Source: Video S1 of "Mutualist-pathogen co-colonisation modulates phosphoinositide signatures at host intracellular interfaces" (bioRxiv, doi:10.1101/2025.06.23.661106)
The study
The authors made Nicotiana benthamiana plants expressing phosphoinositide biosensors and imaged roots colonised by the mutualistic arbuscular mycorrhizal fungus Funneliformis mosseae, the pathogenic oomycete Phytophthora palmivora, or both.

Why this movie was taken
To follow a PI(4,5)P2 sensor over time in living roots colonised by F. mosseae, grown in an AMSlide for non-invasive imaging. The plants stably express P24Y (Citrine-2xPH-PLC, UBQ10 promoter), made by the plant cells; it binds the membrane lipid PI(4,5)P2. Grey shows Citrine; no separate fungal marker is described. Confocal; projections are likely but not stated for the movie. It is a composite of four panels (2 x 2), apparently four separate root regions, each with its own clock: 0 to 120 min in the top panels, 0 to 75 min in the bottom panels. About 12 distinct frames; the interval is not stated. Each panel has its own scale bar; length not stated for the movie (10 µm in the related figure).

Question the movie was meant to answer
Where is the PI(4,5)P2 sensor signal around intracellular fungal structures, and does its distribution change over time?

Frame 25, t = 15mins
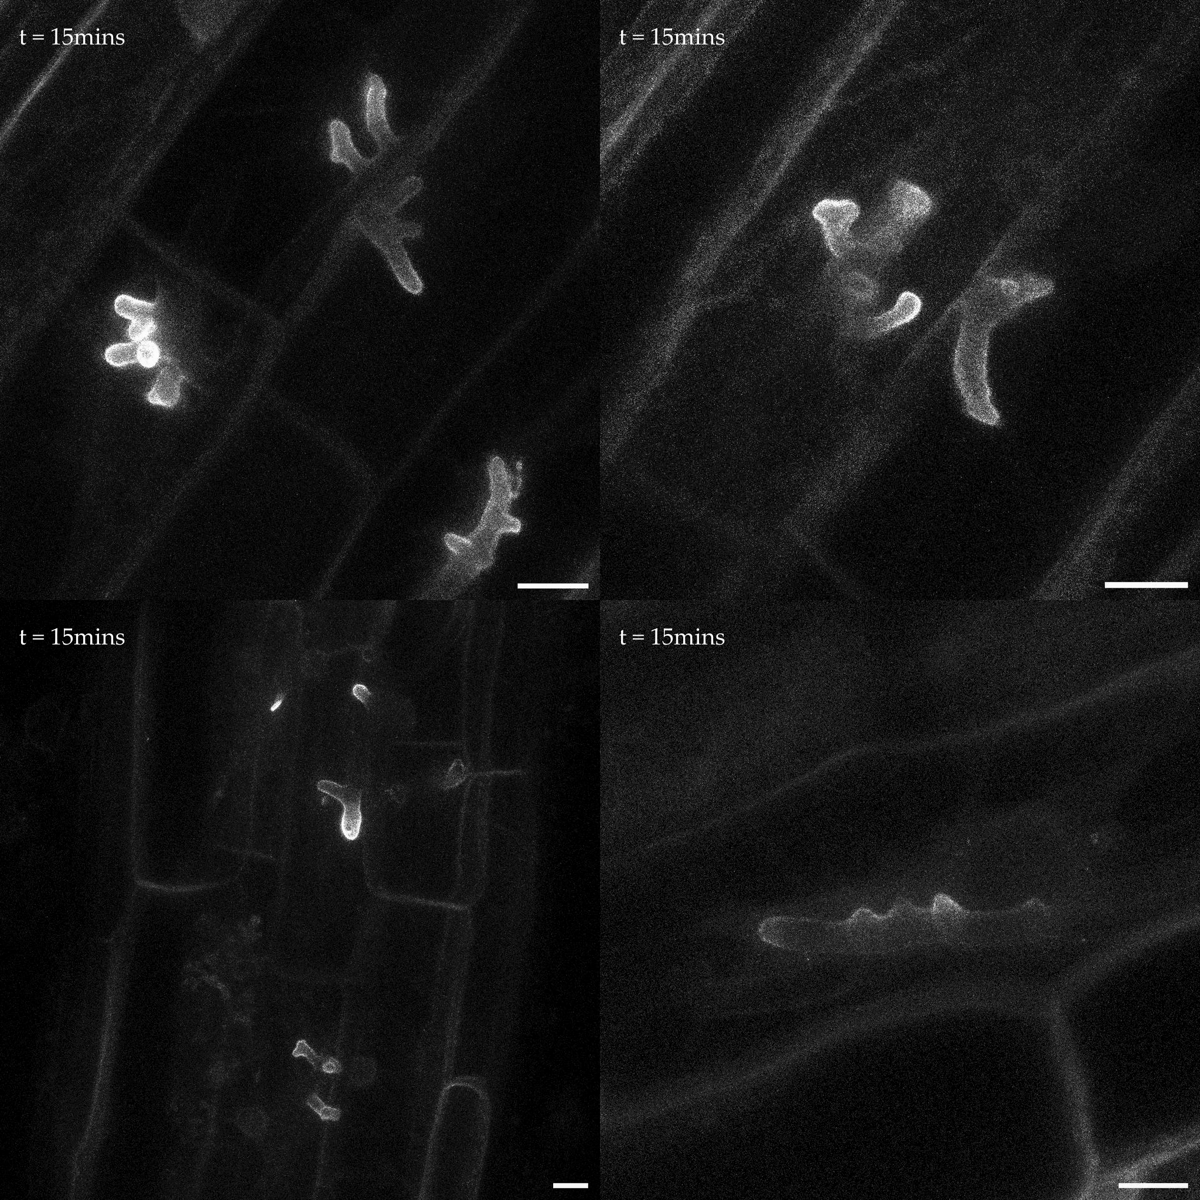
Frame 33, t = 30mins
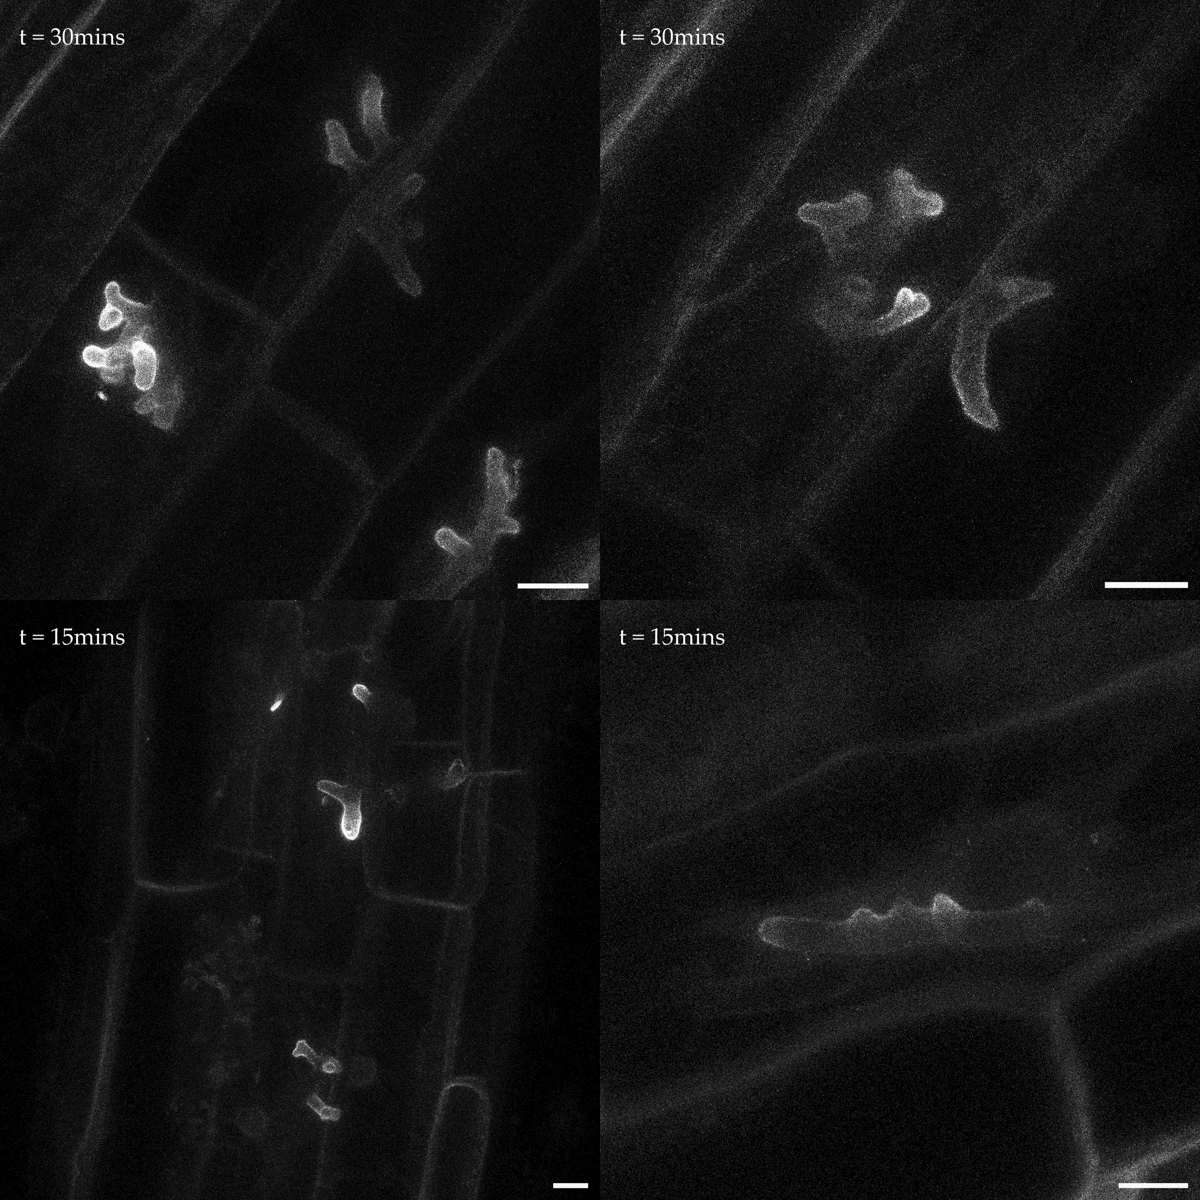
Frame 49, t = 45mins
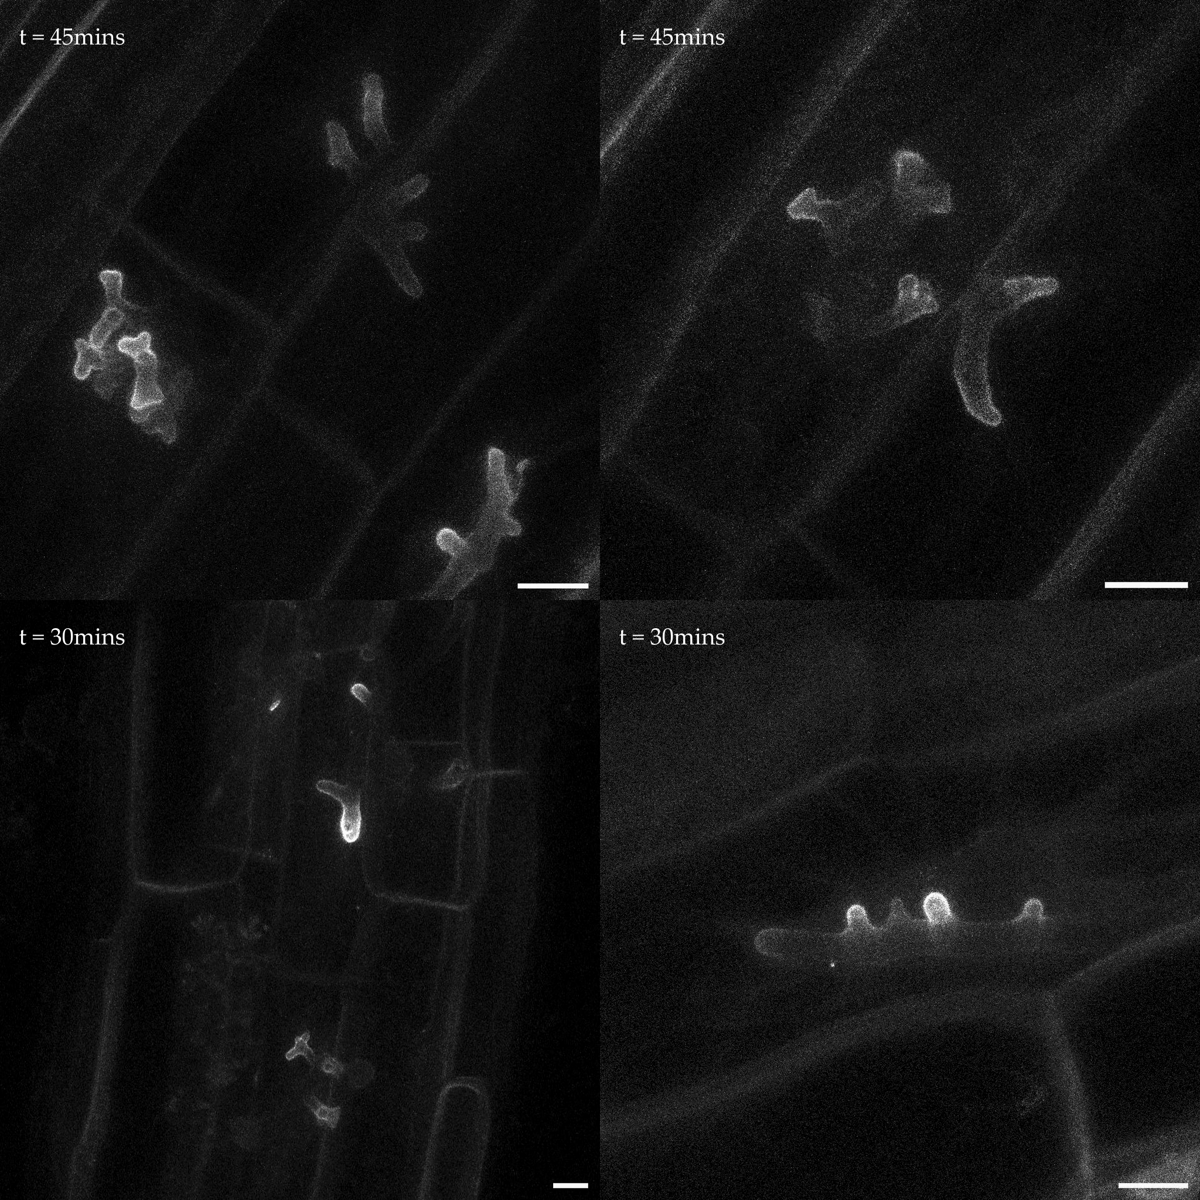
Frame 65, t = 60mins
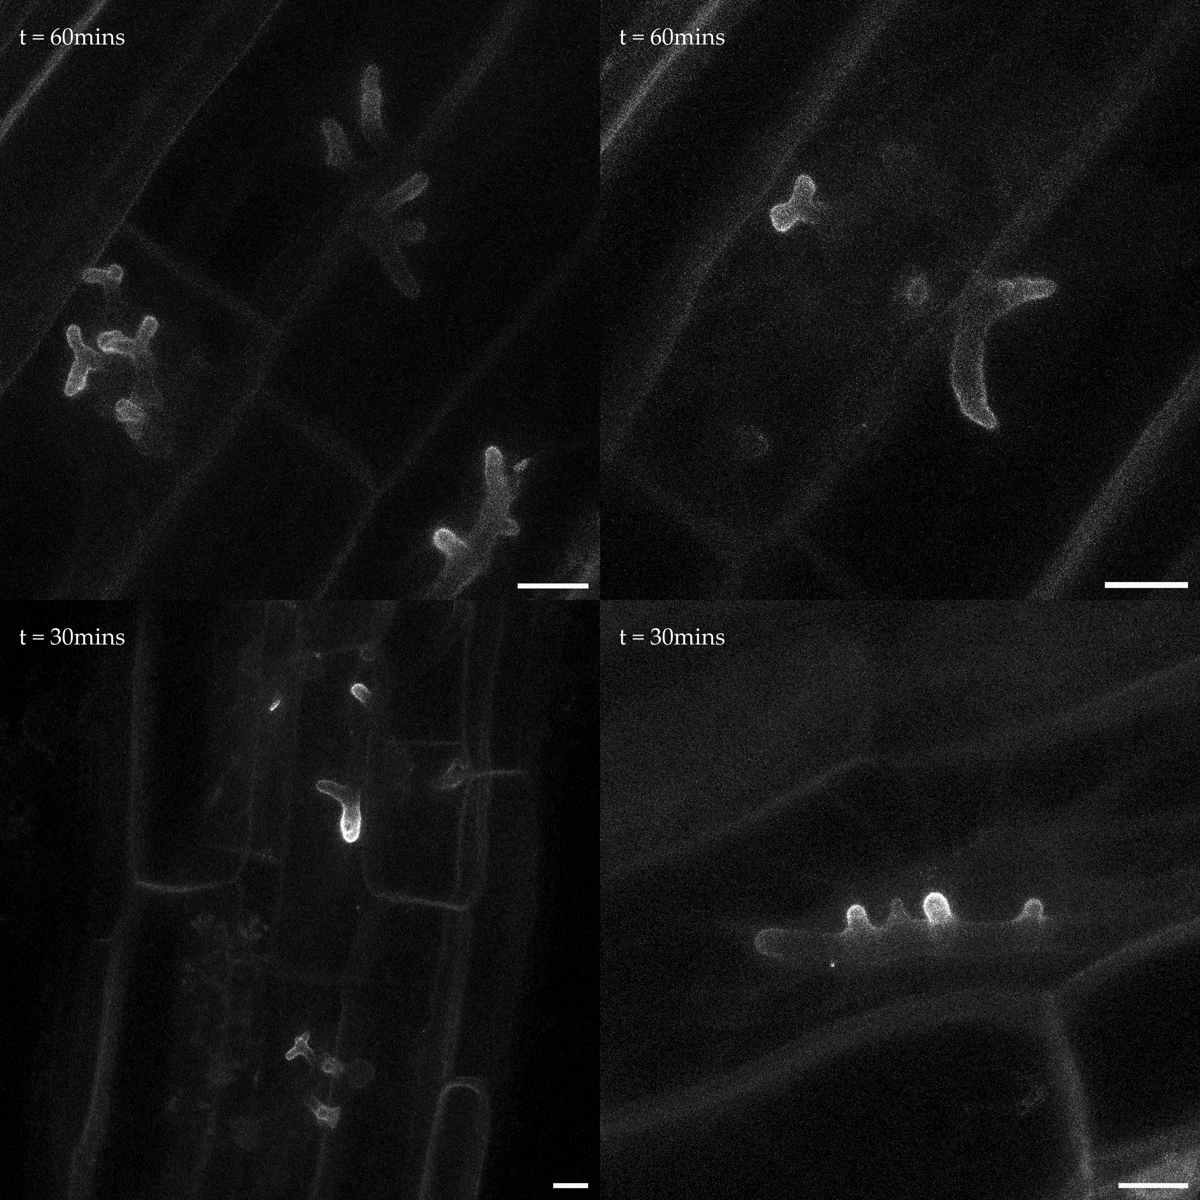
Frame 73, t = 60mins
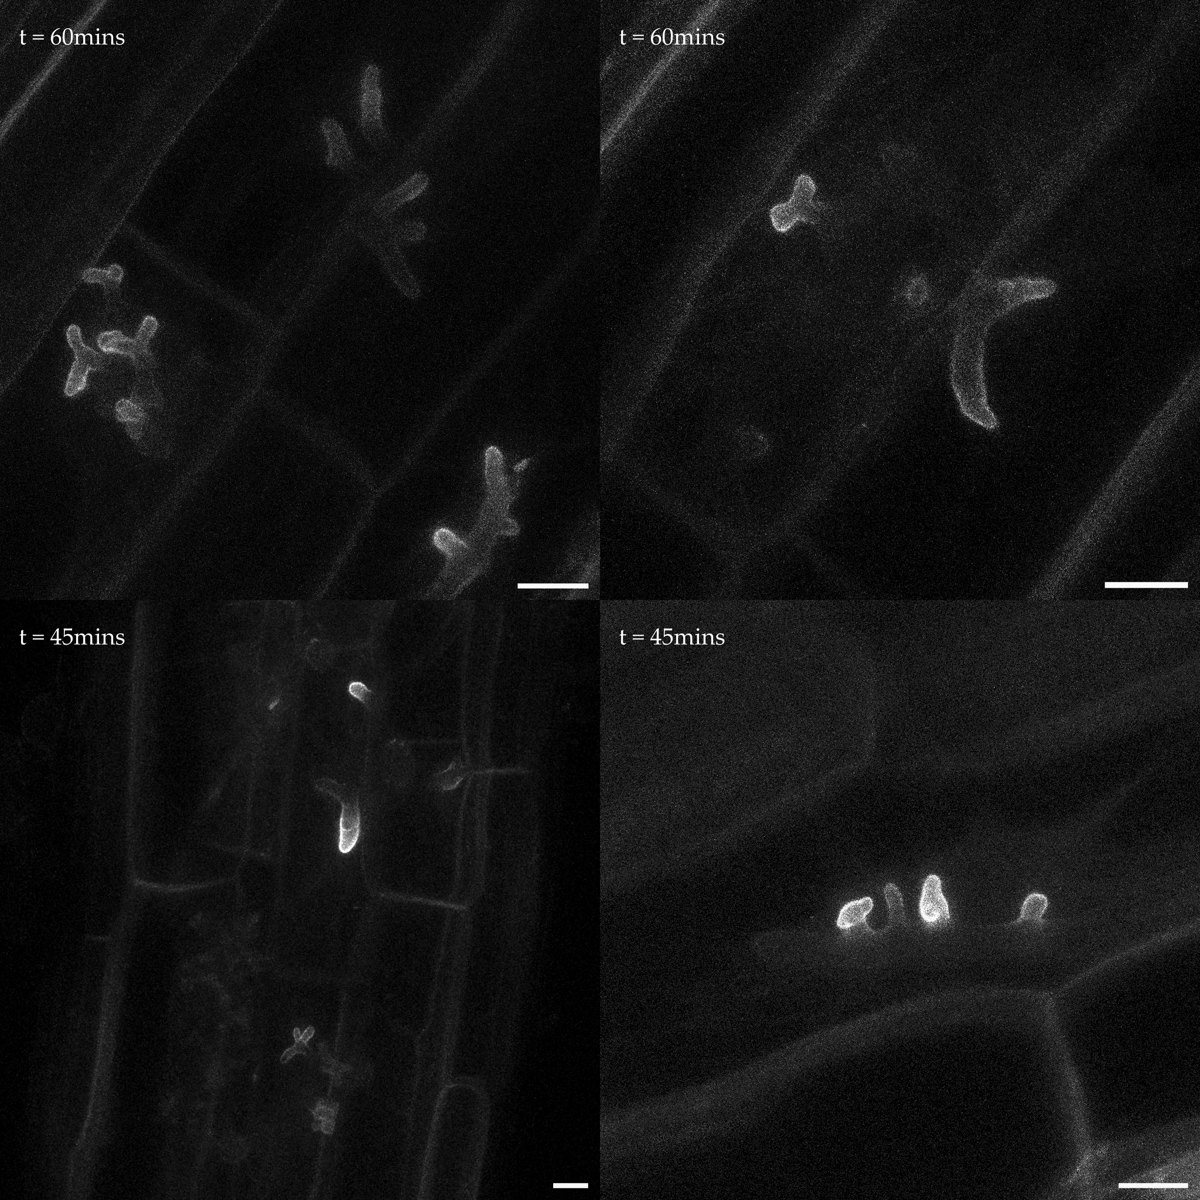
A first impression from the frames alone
A stalled blunt tip becomes tapered and elongates faster with no rise in PI(4,5)P2 signal. Seen: the intrusion has a bright rounded end and hardly moves for 30 min (own clock), then narrows and advances in three successive, increasing steps to 75 min, with the bright zone moving along and the rear fading. Tip brightness is similar when stopped and moving. Neighbouring walls stay put. Inference: tip geometry, not lipid amount, tracks the switch into unbranched hypha-like extension; this differs from the lobing and forking elsewhere and may be a second growth mode, such as crossing the cell.

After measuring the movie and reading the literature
One bright fungal tip idles, thins, then speeds
Inside a living root cell, one blunt fungal tip covered by plant membrane rich in a signalling lipid crept for 30 minutes, then grew several times faster as it narrowed, with no measured brightening of the lipid sensor; four of the five other tips that resumed or began growth did brighten.

What could not be tested comes first: growth in depth (no z-stack), a brief rise between images (15-min sampling), repeat in another movie (none), and cause. The generality test came out against the finding.

The movie follows plant membrane labelled for PI(4,5)P2 around Funneliformis mosseae in root cells. The flagged tip has six genuine time points. It crept 2.1 and 2.8 px per interval, then advanced 10.7, 20.4 and 24.0 px, with wall drift of no more than 0.8 px. Acceleration survives three thresholds. Width 20 px behind the tip fell from 21 to 15.5 px and the hypha turned. Mean cap signal stayed at 135-150, and means at other thresholds were flat or falling; the total over the shrinking apex fell by a third. Against this, the cap median rose about 20% at 45 min, 6-15% of cap pixels were near saturation, and the last image probably has a shifted stack. So the observation stands for one tip.

It is not the rule. Of six tips that restarted or began growth, one did so cleanly without a rise, one is ambiguous, and four brightened. One lower-right bud brightened from 101 to 182 before its large advance, which is what the first reader said would refute the idea, although in a different tip. Narrowing here is simultaneous with acceleration, so geometry is a correlate. Nothing shows the hypha crossing the cell, and linear hyphae preceding arbuscules are in the paper's Fig 2H.

The paper says non-growing tips lack a prominent focal signal. Of eleven hand-picked tips near-still in projection for at least 30 min, six dimmed, three stayed bright and two dimmed then brightened without clear advance. The majority agrees with the authors. The exceptions may be slow growth, growth in depth, or a cap that persists; early whole-field dimming in the top panels may exaggerate some fading. A fixed internal arc left behind by the main tip keeps a depth explanation open.

My reading is that this tip never fully stopped, retained the cap expected of a growing tip, and then sped up. Stop-and-go growth in mycorrhizal hyphae (PMC10964749) and bulging at arrest with recovery (PMC9882835) are known, and the tip cap is the preprint's own result. What remains new is a quantified single case and a small, unblinded count. Individual z-slices and sampling every minute below saturation would settle the remaining questions.

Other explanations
Rivals overlap; figures do not sum to 1.
1) Depth: the blunt tip first grew along z. FOR: heading turned; an internal arc at y about 230-232 px stays fixed as the tip moves on, perhaps an end-on lobe. AGAINST: side-on outline with continuous walls; 57 px advance past the arc. Contributor 25%; whole story 8%. Needs the z-stack, not available.
2) A new apex emerged from the old bulb, the arc being a collar. FOR: fixed arc, turn. AGAINST: smooth outline change at 15-min sampling. 20%.
3) A real rise was hidden or brief. FOR: clipping, cap median 145 to 172 at 45 min, 15-min gaps, and a different tip that brightened BEFORE advancing. AGAINST: cap mean, apical mean and threshold-varied means are flat or falling, clipping has no trend. 30%.
4) Tip geometry rather than lipid amount controls the switch (first reader). FOR: narrowing with acceleration here. AGAINST: simultaneous, n = 1; 4 of 6 tips brighten. As a general rule 5%.
5) Distinct second growth mode or cell crossing. FOR: unbranched, straight. AGAINST: linear hyphae before arbuscules already in Fig 2H; no wall crossing seen. 10%.
6) Drift or splice as cause of movement: excluded, <2%.

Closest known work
NEAREST OPENED: the source preprint: growing F. mosseae tips carry the P24Y cap. Left as new: one tip's speed, width and signal record, plus counts showing mixed behaviour of near-still tips.
PMC10964749 (opened): stop-and-go growth of asymbiotic AM hyphae, about 0.3 um/min between arrests; same intermittency, similar speed; no root, no host lipid.
PMC9882835 (opened): Aspergillus tip bulging with arrest and recovery of vesicle pool on restart; same shape-growth-polarity link; fungal vesicles, not host membrane.
PMC6934022 (opened): endocytic TPLATE at perifungal membrane tips in AM roots; no restart kinetics found.
PMC12704382 (opened): Botrytis elongation rate tracks roundness of vesicle focus; width and apex curvature did not differ between its two groups.
PMC11808451 (passages): the AMSlide; no tip tracking found.
Ivanov & Harrison 2019: not opened; known only through the preprint's summary, so its overlap is unchecked.

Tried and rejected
General rule 'restart needs no lipid rise': rejected, 4 of 6 tips rise. General claim that paused tips keep their cap: rejected, 6 of 11 dim. Cell crossing: no evidence. Drift or splicing: excluded; one wall window gave meaningless -12 to -49 px shifts because moving structures lay in it. Wrong crops: a 'second tip' box in a check was the static spot; lower-right boxes in a check were off target; both redone. Once the lower-right trunk faded (60-75 min) its position values are noise; likewise the faded top-left tip at the end. A small mask at the 65% threshold jumps to another part of the mid bud at 60-75 min; the 35-50% values were used. Fungal septum as the arc: unneeded, since the sensor is in the plant.

